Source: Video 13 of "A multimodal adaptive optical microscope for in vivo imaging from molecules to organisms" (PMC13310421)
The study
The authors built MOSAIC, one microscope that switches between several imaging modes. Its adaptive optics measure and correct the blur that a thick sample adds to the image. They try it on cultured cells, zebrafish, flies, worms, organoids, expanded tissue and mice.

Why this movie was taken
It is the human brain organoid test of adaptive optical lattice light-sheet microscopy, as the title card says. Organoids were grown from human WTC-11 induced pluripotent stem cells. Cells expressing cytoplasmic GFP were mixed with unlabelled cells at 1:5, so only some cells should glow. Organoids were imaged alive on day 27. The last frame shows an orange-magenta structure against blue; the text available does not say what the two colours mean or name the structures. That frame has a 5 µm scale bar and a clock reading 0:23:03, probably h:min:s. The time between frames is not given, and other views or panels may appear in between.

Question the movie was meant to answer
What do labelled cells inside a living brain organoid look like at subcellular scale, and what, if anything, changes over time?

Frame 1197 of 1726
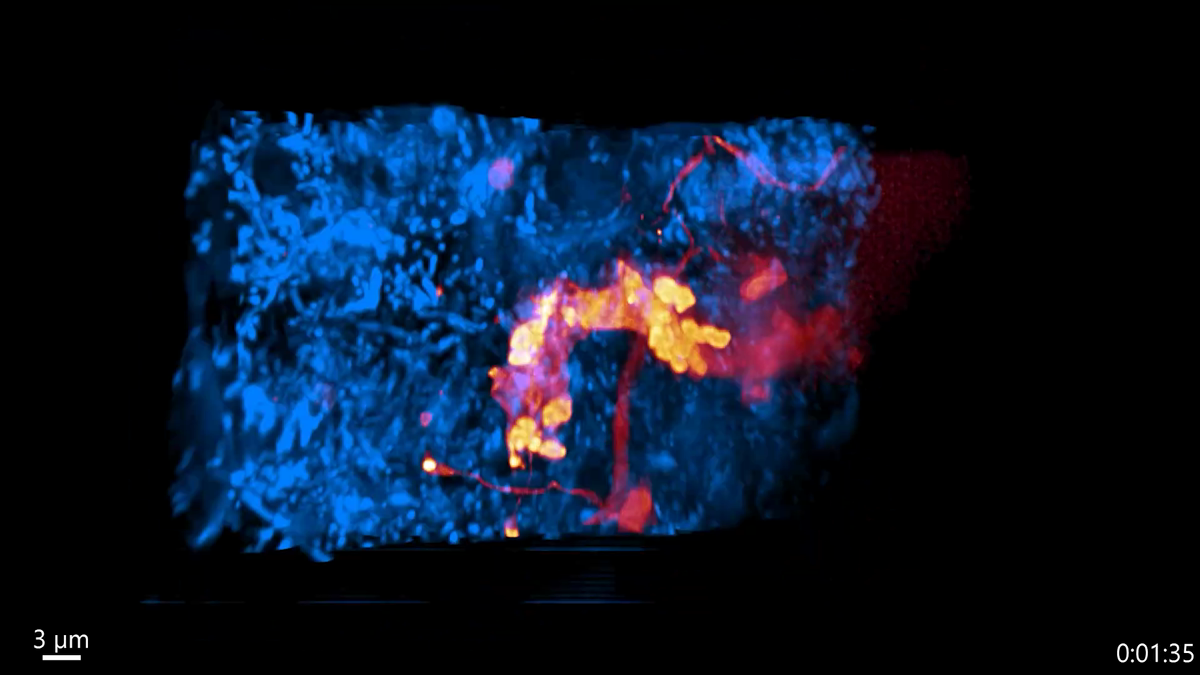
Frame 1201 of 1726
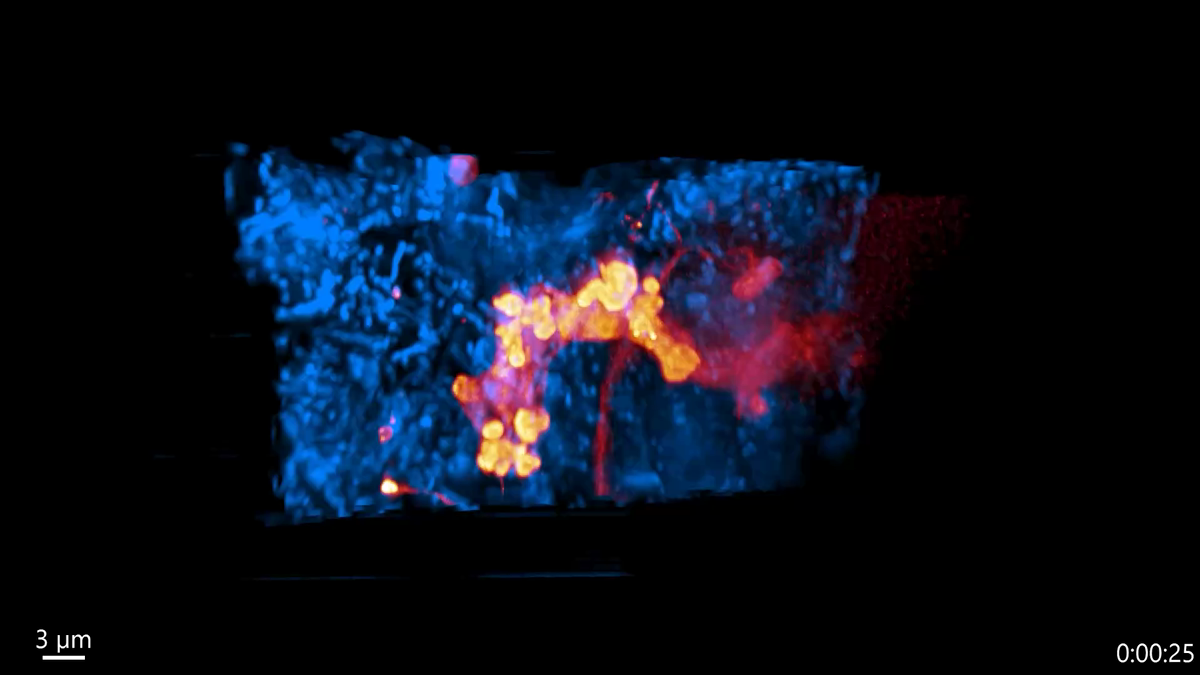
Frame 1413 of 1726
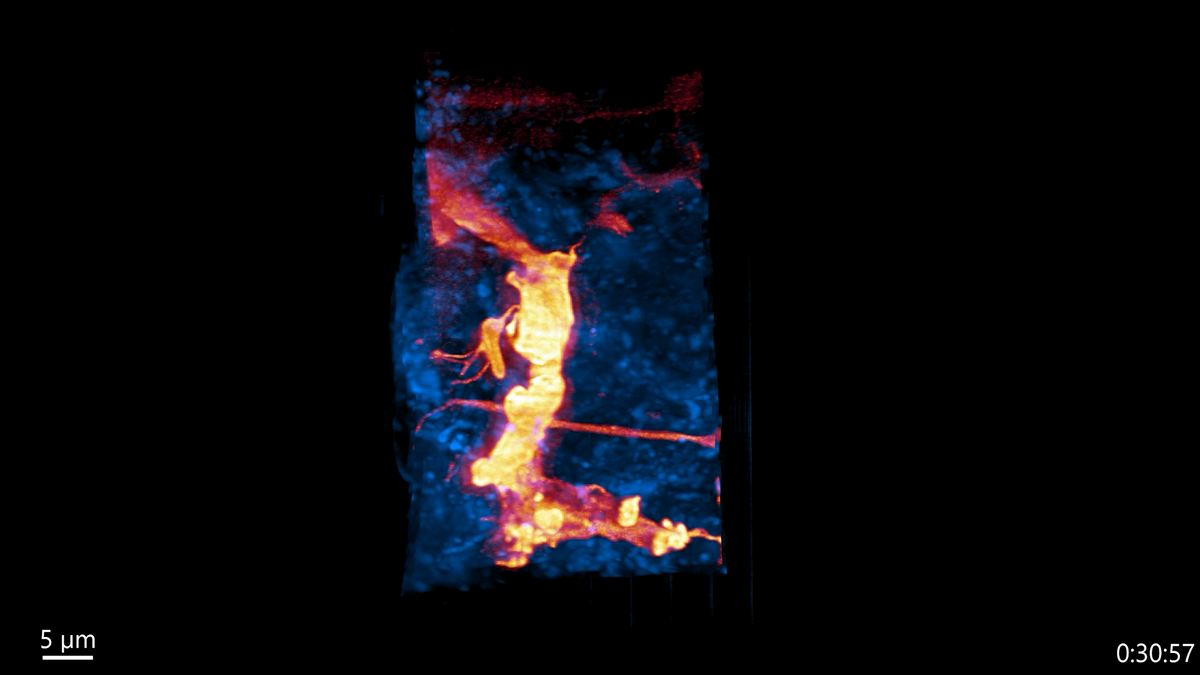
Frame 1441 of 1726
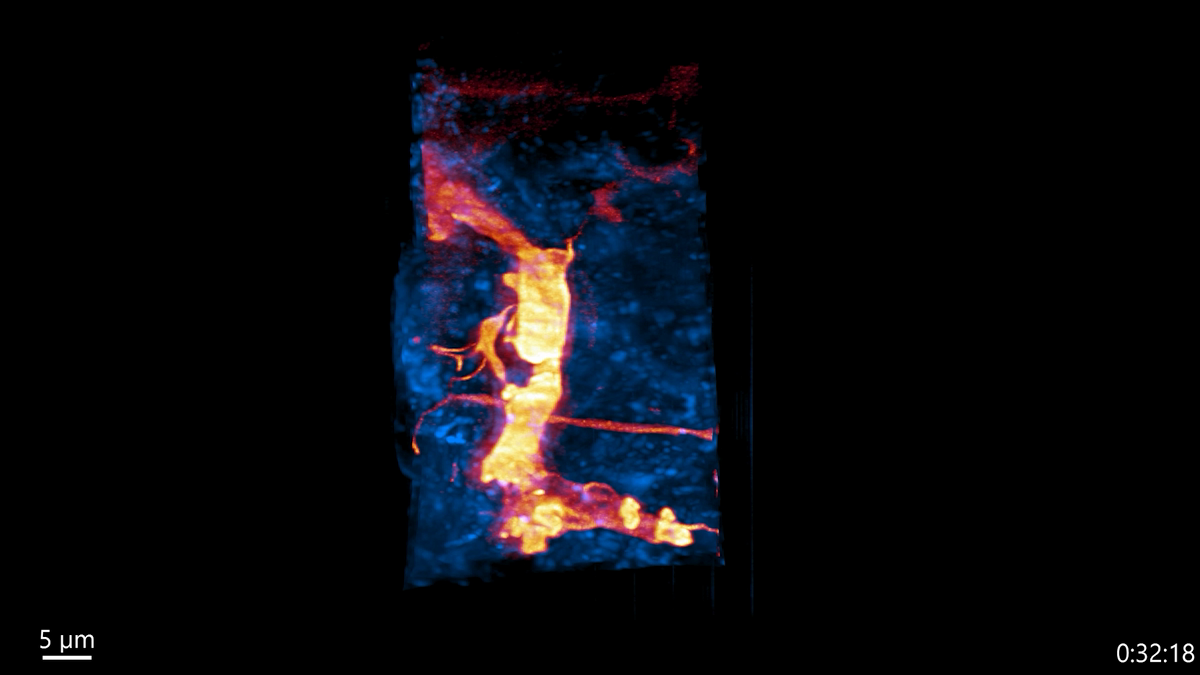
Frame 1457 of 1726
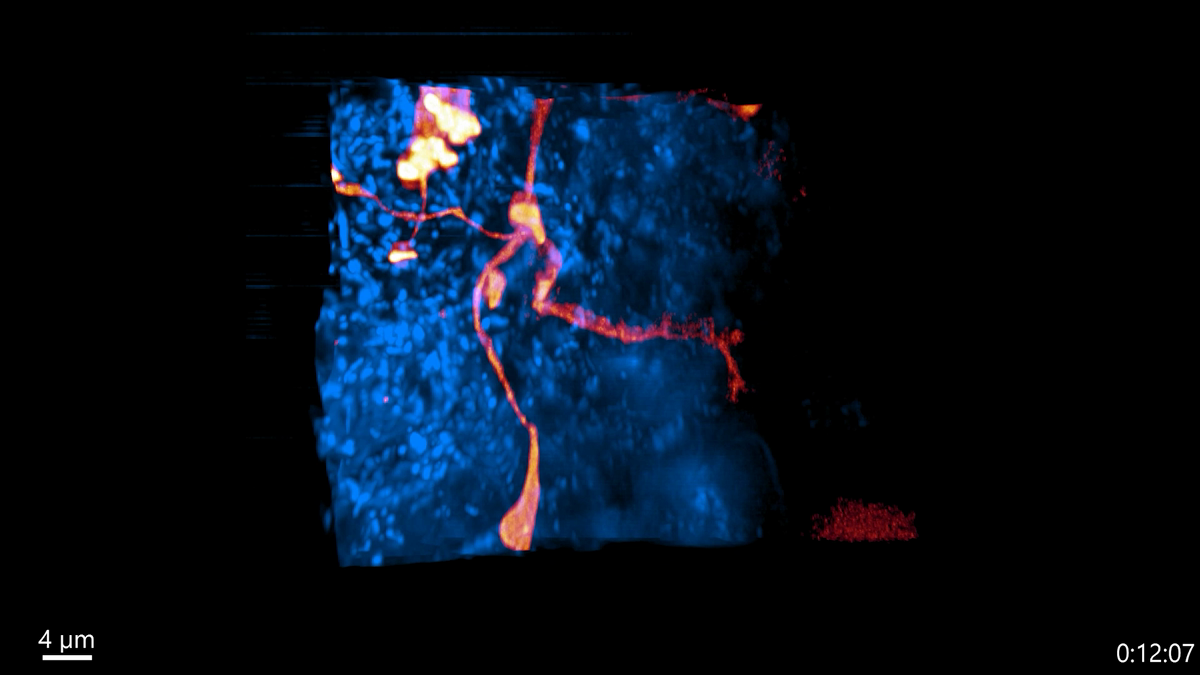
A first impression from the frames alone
A cell blebs for about half an hour without rounding up or breaking up. Blebs are present at 0:00:25 and still cycling around 0:31, with one inflating and shrinking within about a minute in a nearly constant view. The cell keeps two long bent arms and its GFP throughout. In other systems, apoptotic blebbing commonly comes with rounding and fragmentation, while sustained cyclic blebbing also accompanies stress or bleb-driven movement. Keeping an elongated shape while blebbing is unusual enough to follow.

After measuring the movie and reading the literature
Bent organoid cell keeps blebbing for half an hour
One long, bent fluorescent cell in a living human brain organoid keeps pushing out and pulling back bubble-like bulges for a whole 31-minute recording, and a second, compact cell in the same field does it too, so stress or slow dying is as open as a healthy cause.

What this movie cannot say comes first: no death reporter, drug, low-light control or follow-up exists, so whether the blebbing cell is dying is untested. Only one elongated blebbing cell is shown.

The authors' arrow already says 'blebbing cell'. The rotating close-up is a poor test, but the same cell appears earlier with the camera still, from 0:00 to 0:31, as 49 volumes about 38 s apart. Its fine GFP pattern changes more between volumes (correlation 0.76-0.82) than six chosen regions nearby (0.90-0.98) or four in the periphery (0.95-0.99). When every small block is re-aligned separately the gap narrows but stays: median 0.91 in 8 blocks against 0.96 in 104, with 1 of 36 contrast-matched blocks as low. Edge positions jump by more than 1 um at 18-21% per volume, against 3-7% in controls. The lobes truly turn over, throughout, though activity on the right arm declines somewhat.

The block scan also changed the story. Its lowest values lie on a second, unlabelled, compact cell, which blebs too and loses its angular outline. So blebbing is not peculiar to the bent cell, and local stress, light damage or death in the organoid interior becomes more plausible.

The bent cell keeps its shape, 17 to 30 um in its bright part, without visible break-up; part of its lengthening is haze clearing. Most bulges last one volume, so 'within about a minute' sits at the sampling limit. MitoTracker over the body is steady in the fixed view, but the close-up and a cruder comparison fall. Net movement of about 2 um argues against bleb-driven migration.

Blebbing while elongated is less unusual than proposed. Mesenchymal precursors do it in culture, astrocyte-like cells show blebs, human stem cells show prolonged non-apoptotic blebbing, and neuronal lines bleb without caspase activity and recover. The paper's text, Methods, Supplementary Fig. 18c and tables measure none of it. I judge it a real example of a known behaviour in an unusual setting, with stress slightly ahead of slow apoptosis. The deciding test is hours of imaging every few seconds with a caspase reporter and a low-light control.

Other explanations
1. Early or slow apoptosis of a cell moored in tissue (about 37%). For: lobes on both arms, organoid interior, a second blebbing cell growing compact, right arm becoming smooth, two falling MitoTracker readings. Against: no rounding or clear fragmentation in 31 min; fixed-view MitoTracker steady. hESC apoptotic blebs retracted in 64 s and dynamic ones in 22 s; 38 s sampling cannot decide.
2. Physiological blebbing of a migrating or process-extending cell (about 12%). For: leading-edge blebs occur in elongated mesenchymal precursors and on astrocyte-like cells. Against: net movement about 2 um; blebs on both arms, not one front.
3. Light damage (a cause, compatible with 1 or the main reading). Two blebbing cells in one field weaken my earlier argument against it. Against: the bent cell blebs at time zero, other labelled structures are quiet, and so is the periphery. Central-series light dose is not separately listed and prior exposure is unknown.
4. Static lobes made to look alive by rotation, drift or display (under 3%). Excluded by the still camera and by locally re-aligned blocks.

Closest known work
Nearest, PMC6414319 (passages read): human embryonic stem cells with dynamic versus apoptotic blebbing; dynamic blebbing typically subsides within an hour of plating, with intact mitochondria. Differs: freshly plated single cells.
PMC4773234 (passages read): non-apoptotic blebs in elongated mesenchymal precursors. Same: blebbing without rounding. Differs: 2D culture, leading-edge blebs.
PMC10329692 (passages read): neuronal lines bleb under stress independent of caspases and recover. Differs: shrinkage and neurite retraction, ethanol.
PMC4024314 (passages read): changing blebs on astrocyte-like cells at 3-min intervals.
PMC12390842 (opened): long-term light-sheet of brain organoids; no match for bleb or apoptosis.
PMC3267745 (opened): 'bleb' not matched.
PMC3758302 (abstract only): excitotoxic bleb damage in cortical neurons.
Left as new: only the setting, one bent cell inside a 3D human brain organoid, with turnover measured.

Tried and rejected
My own first claim that the effect is specific to this cell: rejected, since a second cell blebs. Timing individual blebs: impossible at 38 s sampling. A halt of blebbing: not seen, though the right arm declines. Growth of the cell from bright area (59 to about 110 um2): rejected because the arm clears from haze. MitoTracker loss: readings conflict. Radial controls in a check: invalid, badly centred. Peripheral control first failed on a missing frame name, redone in a check.

